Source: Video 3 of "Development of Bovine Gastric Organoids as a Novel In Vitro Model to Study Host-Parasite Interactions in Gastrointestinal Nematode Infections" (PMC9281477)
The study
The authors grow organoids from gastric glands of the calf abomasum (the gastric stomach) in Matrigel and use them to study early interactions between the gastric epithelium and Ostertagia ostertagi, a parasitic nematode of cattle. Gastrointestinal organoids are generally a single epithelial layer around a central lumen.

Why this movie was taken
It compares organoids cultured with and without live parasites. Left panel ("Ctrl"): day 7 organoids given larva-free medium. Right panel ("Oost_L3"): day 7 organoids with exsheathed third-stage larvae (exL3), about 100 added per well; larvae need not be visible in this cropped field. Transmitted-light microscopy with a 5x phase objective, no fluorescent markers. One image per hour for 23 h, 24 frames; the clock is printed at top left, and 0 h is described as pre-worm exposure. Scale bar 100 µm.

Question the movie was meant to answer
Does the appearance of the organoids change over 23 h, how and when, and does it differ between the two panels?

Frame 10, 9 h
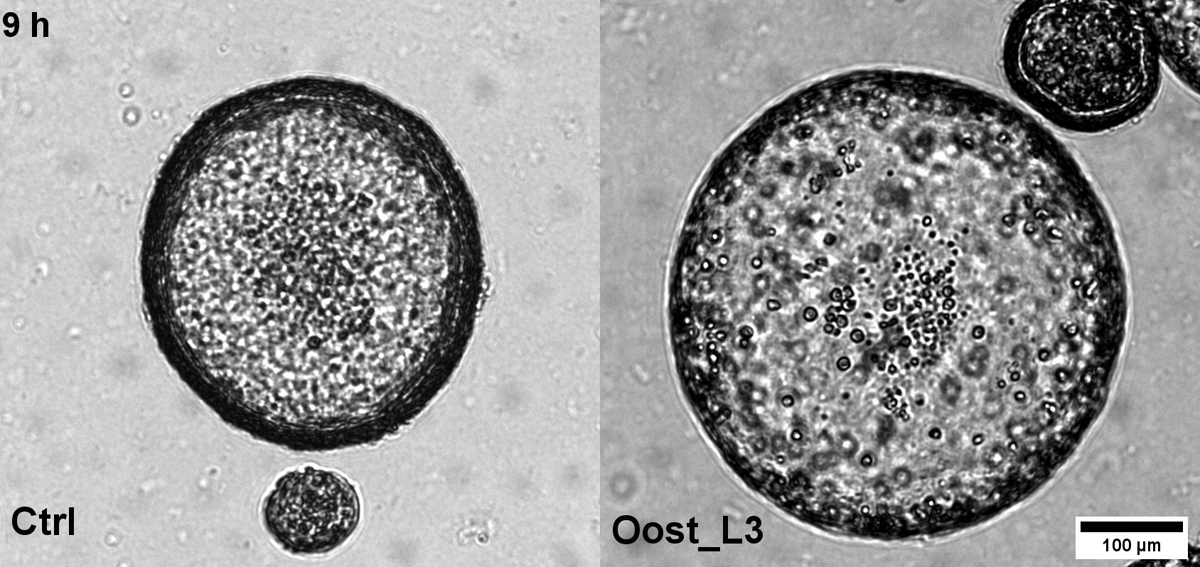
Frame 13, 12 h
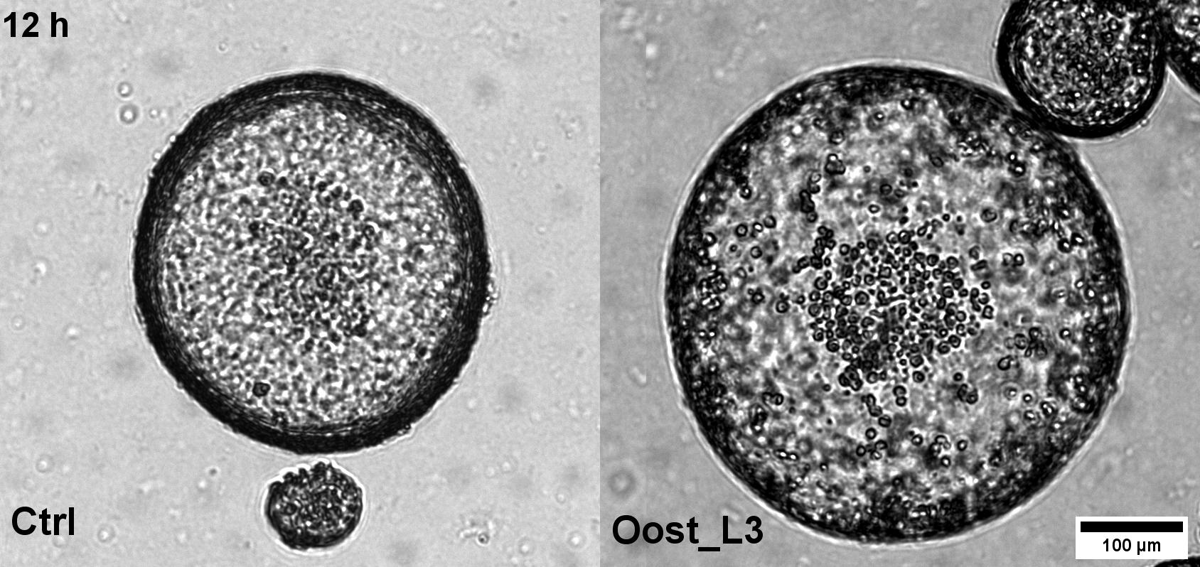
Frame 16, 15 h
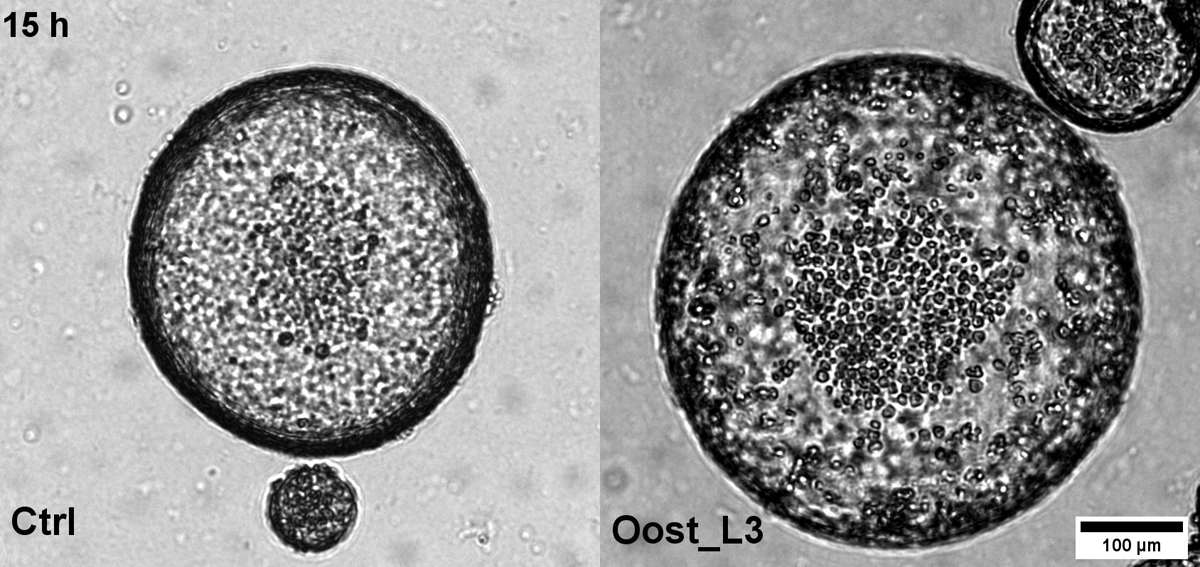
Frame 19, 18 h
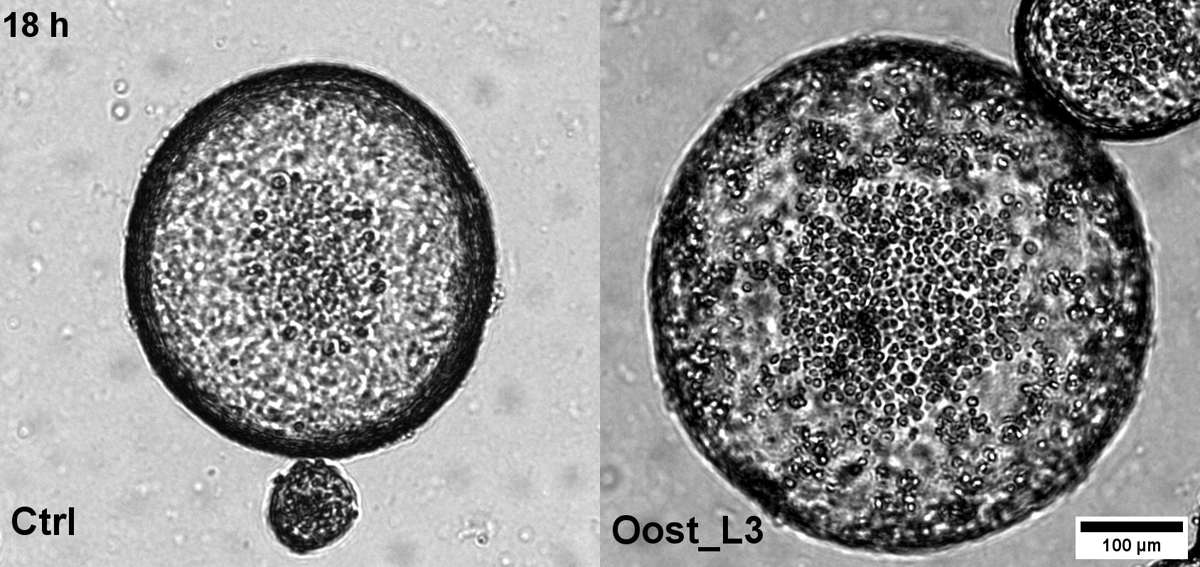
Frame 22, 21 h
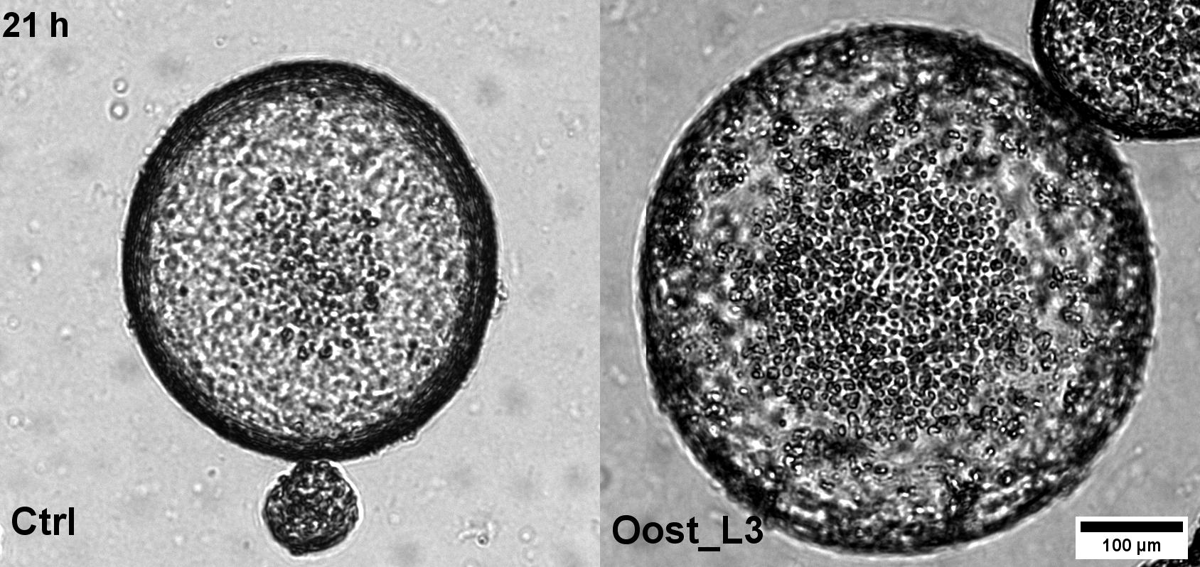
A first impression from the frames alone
A slack, collapsed organoid refills at about the same slow rate per wall area as its fully stretched neighbour, suggesting that secretory drive fell across the well after 6 h. Seen: the main organoid swells quickly to about 6 h, then slowly. The neighbour first widens from about 140 to 200 µm in 3 h, but after collapse takes about 11 h to go from 155 to 220 µm. Treating both as spheres, I estimate inflow per wall area at roughly 10 µm/h (neighbour) and 15 µm/h (main) in the first 3 h. Later it is about 3 µm/h for both: the neighbour's refill and the main organoid from 12 to 23 h. The large control averages about 1.5 µm/h. Inference: wall tension alone should slow only the stretched organoid, yet the recoiled one also fills slowly. A fading or desensitised secretory stimulus therefore explains the slowdown better than mechanical resistance. The earlier notes left those options open. A persistent leak or damage in the neighbour remains an alternative, and the neighbour is cut by the field edge.

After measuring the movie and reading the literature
Collapsed organoids refill at very different speeds
One parasite-exposed stomach organoid that collapsed stalled for six hours and then swelled faster than its stretched neighbour, and other collapsed organoids refilled either quickly or slowly, so slow refilling in this one does not show that a shared fluid-secreting stimulus was fading.

No test here separates a leak from a weaker stimulus: there is no luminal tracer, fresh stimulus or puncture. What follows is what growth curves alone can say.

Organoids exposed to Ostertagia larvae balloon with fluid. The first reader saw a small organoid collapse at 7-8 h and refill slowly, at the same rate per wall area as its stretched neighbour, and inferred a fading stimulus.

The coarse numbers hold: 16 µm/h (main) and 10 µm/h (neighbour) in the first 3 h, later 2.8 for the main, a mean of 3.2 for the neighbour over 8-19 h, and 1.5 for the large control. But the equal rate comes from averaging. In this one organoid, refill stalls for six hours (1.3 µm/h), then runs at 5.6 µm/h from 14 to 19 h, against 3.2 for the main organoid. Cropping and stage drift do not produce this. After 19 h it cannot be measured.

Video 2 offers five more shrink episodes in four organoids. Two refilled fast: one after a larva was seen leaving, at about 0.10 per hour in fractional radius by hand fit, like initial ballooning; one within about an hour, by eye. Two were slow, each nearly flat for one to three hours first. One, a second collapse of a previously fast organoid, had not recovered by the end. The hand-fitted rate is soft: an automatic fit failed and plausible error spans 0.06-0.14.

Fast and stalled refills at about the same time in one field argue against a single shared drive setting the speed. Local leak and repair fits best, at about 50%. Three of five episodes were nevertheless slow or unrecovered, and the second collapse recovered worse than the first, as either a fading drive or accumulated damage would give. In Video 3, dividing by starting wall area makes main and neighbour equal at 14-19 h (11.3 and 10.4 µm/h), below their early rates. A partial shared decline therefore remains possible, at about 15% for that specific reading.

The paper plots rise, plateau by 4 h and later slow rise for 25 organoids (Figure 9B), and shows a larva opening the epithelium as it exits (Figure 8). I found no refill analysis. Inflation, collapse and re-expansion are known in other organoids (PMC7903752); only the parasite setting and the unequal refill are left as new.

Verdict: observation partly confirmed, interpretation not supported. Tracking every collapse in uncropped wells with a luminal tracer would decide.

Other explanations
1. Shared fall in secretory drive (reader), about 25% as main cause; a partial fall of about two-fold cannot be excluded. For: neighbour's fast phase is half its first rate; equal rates per starting wall area at 14-19 h; episodes c, d, e slow; larvae were added in 24 h conditioned medium, so some product arrives as a dose. Against: stall then acceleration; fast refills a and b at about 9 h; population mean area rises again after 10 h.

2. Wall or gel resistance alone, about 10%. For: the stretched organoid is slower than the slack one at 14-19 h; episode a slows as it enlarges in the hand fit. Against: cannot explain stalls while slack.

3. Mechanical hindrance by touching organoids, about 10%. For: the Video 3 neighbour accelerates when it shifts at 14 h, a real move. Against: contact with the main organoid returns by 15-17 h and swelling continues; episode d stalls without visible crowding in the field.

4. Crop, focus or stage artefact for the two phases, about 5%. Crop and drift tests came out against it; hourly sampling could still miss brief collapses.

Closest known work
PMC7903752 (opened by passages) is nearest: pancreas and cholangiocarcinoma organoids inflate, suddenly collapse to about initial size and expand again, modelled as secretion, pressure and rupture, commoner in small organoids. Same: collapse and re-expansion. What is left as new: the setting (bovine abomasal organoids exposed to nematode larvae) and the unequal refill, including a stall, in a few organoids.
PMC9281477 (opened): same movies, ballooning, plateau and larval exit; no refill analysis.
PMC9171199 (opening of abstract only): forskolin swelling of gallbladder organoids; secretion-driven swelling, no collapse mentioned.
PMC8456012 (opening of abstract only): ovine abomasal organoids; no ballooning mentioned there.

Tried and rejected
Steepest-gradient edge fit caught inner rims and misplaced the control; replaced by outermost dark edge with robust fit and bootstrap. First drift test failed where organoids entered the patches; repeated frame to frame. Rim thickness as slackness was contaminated by luminal cells. Neighbour radii after 19 h rejected. Automatic fit of the Video 2 larva-bearing organoid failed, so that rate is hand-fitted. My first statement that Video 2 held only one collapse was wrong: a look at the rest of its field found four more episodes. Five searches on refill, desensitisation, puncture, inflation-collapse and nematode products gave nothing closer than PMC7903752; a further two found no later work on this parasite's ballooning.

